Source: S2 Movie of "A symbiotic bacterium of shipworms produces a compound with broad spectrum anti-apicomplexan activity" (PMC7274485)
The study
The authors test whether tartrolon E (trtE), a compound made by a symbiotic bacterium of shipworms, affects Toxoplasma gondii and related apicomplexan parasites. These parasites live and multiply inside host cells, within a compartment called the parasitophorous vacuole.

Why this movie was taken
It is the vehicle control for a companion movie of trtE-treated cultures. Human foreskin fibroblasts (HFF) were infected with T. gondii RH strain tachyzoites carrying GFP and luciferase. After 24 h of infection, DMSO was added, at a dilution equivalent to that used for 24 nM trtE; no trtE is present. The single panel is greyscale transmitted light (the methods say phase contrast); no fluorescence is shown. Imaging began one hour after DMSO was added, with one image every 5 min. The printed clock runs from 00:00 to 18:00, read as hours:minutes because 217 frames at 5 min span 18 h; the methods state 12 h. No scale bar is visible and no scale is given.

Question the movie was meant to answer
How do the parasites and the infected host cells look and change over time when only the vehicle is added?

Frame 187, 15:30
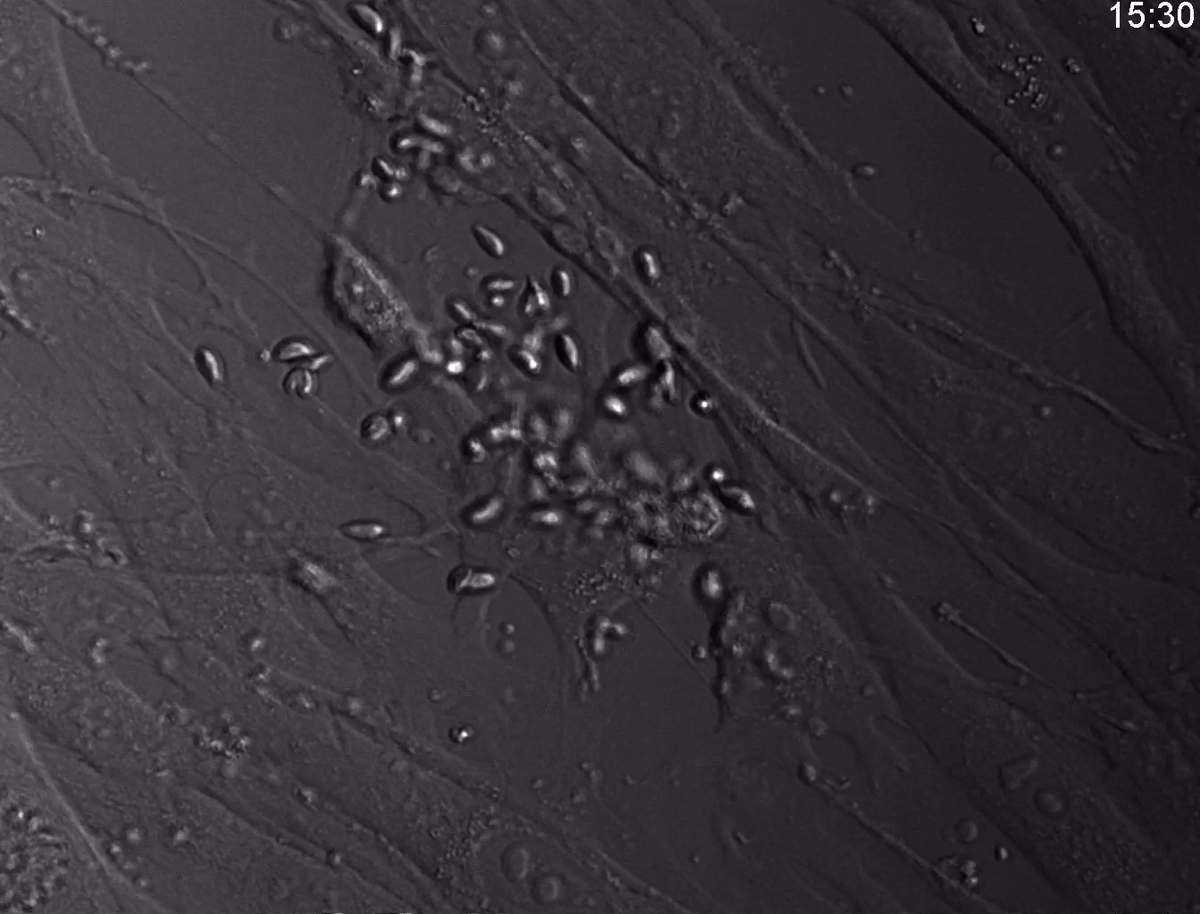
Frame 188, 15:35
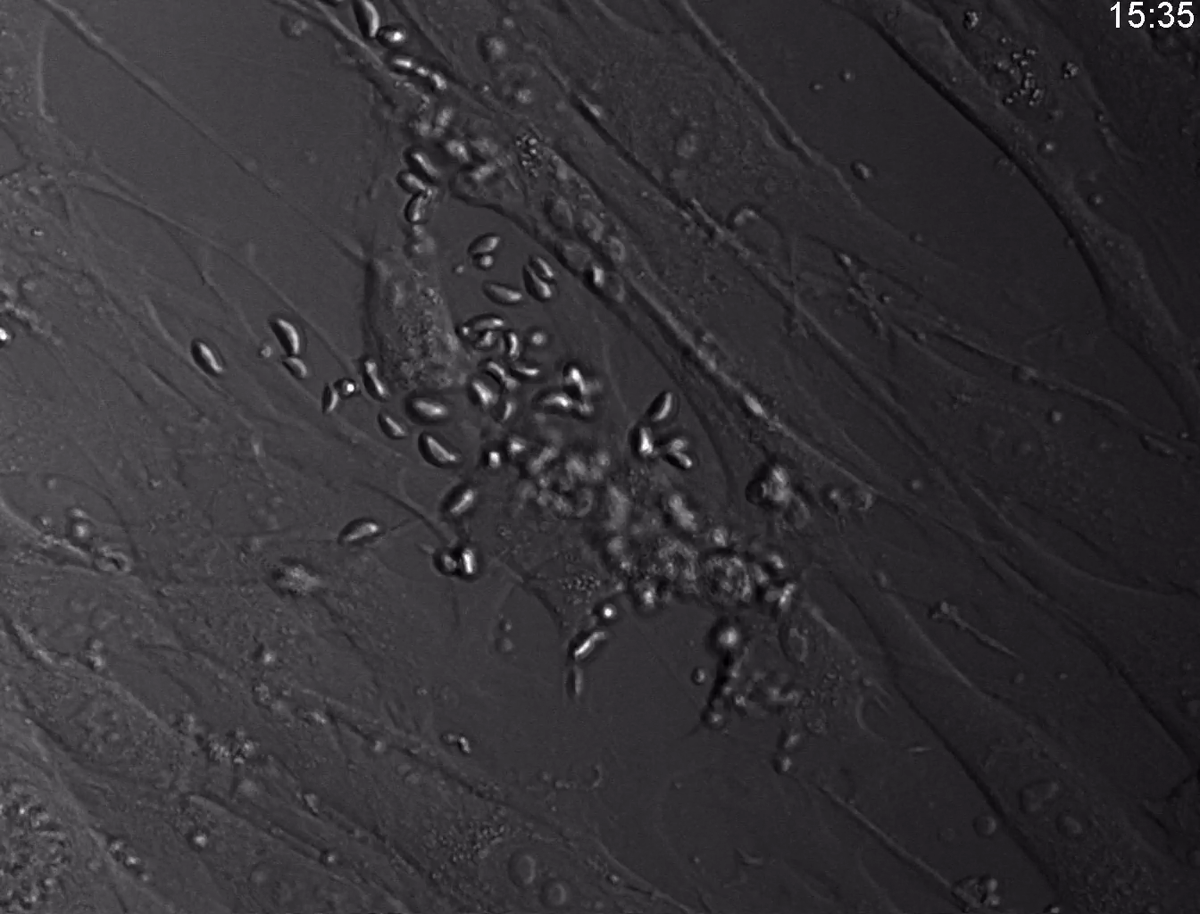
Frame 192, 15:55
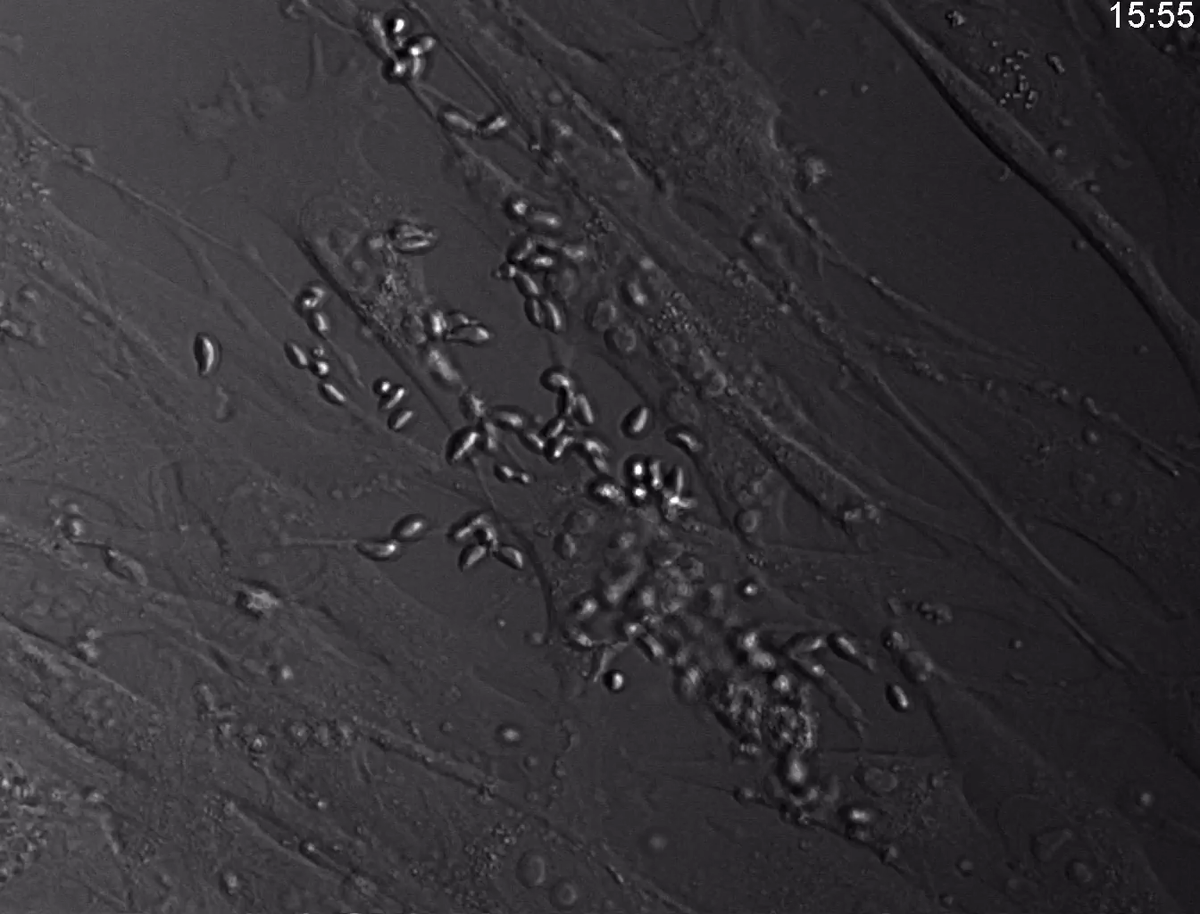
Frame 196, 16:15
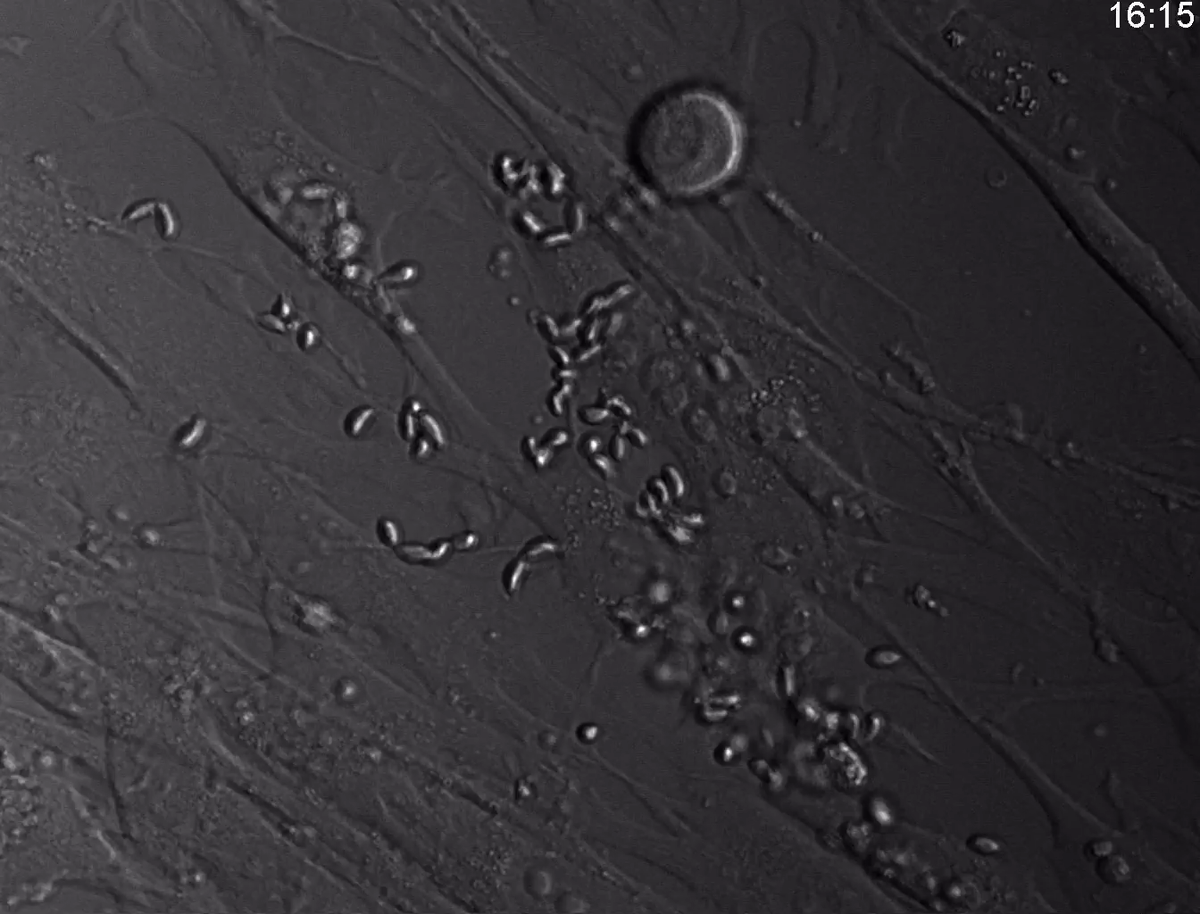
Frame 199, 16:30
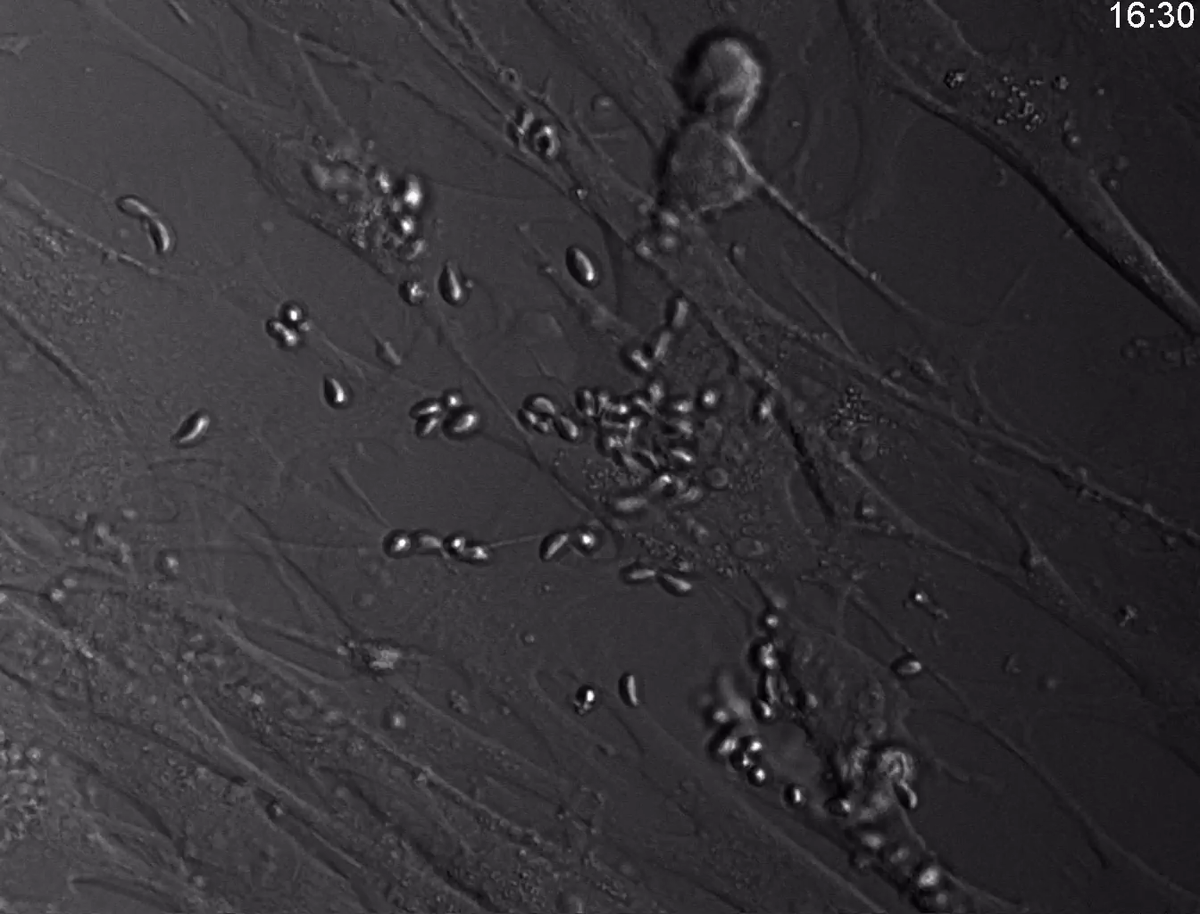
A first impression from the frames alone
Free tachyzoites stay outside, and apparently active, for nearly three hours beside available fibroblasts. Seen: several dozen bright, sharply edged tachyzoites are still outside host cells at 18:00, changing heading and neighbours between frames. Thin fibroblast sheets lie within a few body lengths. Established: entry itself is known to take under a minute, and invasion competence is generally lost over time outside a host. Inference: these parasites may be motile but poorly invasive, from adhesin or secretory exhaustion, immaturity at egress, or few accessible entry sites. The coexistence with muted, probably internalised siblings suggests that one clonal brood differs in invasion success.

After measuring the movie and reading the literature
Many released Toxoplasma linger outside beside fibroblasts
After one infected cell bursts, dozens of Toxoplasma parasites are still outside cells nearly three hours later; why is not settled, but three of them look as if they enter a fibroblast more than two hours after release, so not all had lost the ability.

The tests that would settle the cause are missing: no contact map, no inside/outside stain, no viability readout, no valid immobile control, one egress event. What follows is limited to that.

A vacuole in this vehicle-control movie bursts between 15:05 and 15:10. The first reader noticed that many released tachyzoites are still outside at 18:00. That is right. A fixed detector finds 12-31 bright-core, dark-rim objects before egress, 70 in the first frame after it and 81-84 in the later frames sampled, about 50-60 above debris. Bright area nevertheless falls by about 28%, so separating clumps could hide some loss. The enlarged last frame shows several dozen crisp bodies.

'Active' is not shown. Isolated bodies shift by a median of about half a body length per five minutes, unchanged from first to last third. About half stay within one body length beyond chance, and those change axis by only about 18 degrees. Free diffusion of such a rod would exceed this (calculation). Linking is biased towards short steps, so gliding by the others is not excluded; the bodies could be attached, twirling, resting or partly dead.

Poor invasiveness, the suggested cause, is only partly supported. Soft, low-contrast parasite-shaped bodies appear in the adjoining fibroblast soon after egress. Three more, among some 50-60, appear near lamella edges at 17:15-17:30, over two hours after egress, and stay muted for 30-45 minutes. Their peak contrast, 0.48-0.80, lies below the bright bodies' 5th percentile of about 1.2. If muting means entry, those three were still competent; the rest are untested. Against that reading, one other body went from muted to bright. In one region at the end, three bright bodies sit in a cell-free pocket and muted ones in the lamellae beside it. I lean, at about 45%, towards host access as the limit. Against it, some bright bodies touch or overlie hosts without muting, so a less invasive or dead subset remains likely enough.

The companion trtE movie shows no egress in the frames sampled, so nothing could be repeated. The paper uses this movie only for vacuole appearance, and I found no mention of the free parasites. Its authors say Toxoplasma survives poorly outside cells, yet their assay infects cells after two hours outside. Long extracellular survival of laboratory RH, extended extracellular incubation and mixed motility are known. What remains new is small: three late apparent entries beside a host edge.

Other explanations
1. Intrinsically or progressively poorly invasive subset (adhesin/secretory exhaustion, immaturity), about 30%. For: bright bodies near or on hosts; joined V-shaped or end-to-end pairs; some pairs look one muted, one bright. Against: three apparent entries at 2 h 05-2 h 20 argue against a brood-wide loss, but say nothing about the other 50 or so. Not tested.
2. Many outsiders dead or non-motile, moved by hosts and fluid, about 20%. For: steps below free diffusion, headings mostly kept. Against: crisp crescent outlines at 18:00. No viability dye.
3. Remainder, about 5%: DMSO or imaging effect; no untreated movie.
Separately, readout rival: muting is focus or a lamella sliding over the parasite, about 30% for any single late event. For: the muted-to-bright body (frames 209-211). Against: neighbouring bright bodies stay sharp in the same frames and three bodies stay muted 30-45 min.
Counting artefact as sole cause: rejected; floor 12-31 before and 70-84 after, in a one-frame step.

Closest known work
Nearest opened: PMC2563030: tachyzoites kept up to 24 h at 37 C in complete medium; motile and non-motile parasites in one preparation; some extracellular parasites in endodyogeny. Same: prolonged extracellular state, mixed motility. Differs: no re-invasion timing after natural egress.
PMC7274485 (source; opened): RH tachyzoites outside for 2 h still used to infect HFF in a normalised DMSO arm. Same: competence at about 2 h, in bulk. Differs: no single parasites.
PMC3710486 (opened): laboratory RH-ERP has increased extracellular survival/viability over other type I strains. Differs: genomics, no imaging.
PMC11934331 (opened): only a proportion of tachyzoites move in a 60 s 3D assay. Differs: Matrigel, short.
PMC3012682 (opened): distinct extracellular transcriptional state. Differs: no timing.
Openings only, not read: PMC5242020, PMC10449493, PMC3906025.
Left as new: only the single-brood sight of three late apparent entries beside a lamella edge.

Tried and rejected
Cv2 script failed. Global phase correlation gave implausible jumps; patch drift was noisy. Debris tracking as an immobile control failed. The lag-12 chance link in a check returned nothing; an offset control was used instead. Full single-parasite tracking abandoned at 5 min sampling. 'Falling count equals invasion' rejected: count flat, area falls, neither separates invasion from declumping or leaving the field. Eight literature queries found no imaging of delayed re-invasion by one egressed brood; only titles and abstracts of open papers are searched. Not done: contact map of bright bodies, pre-muting contrast traces, count of early muted bodies.

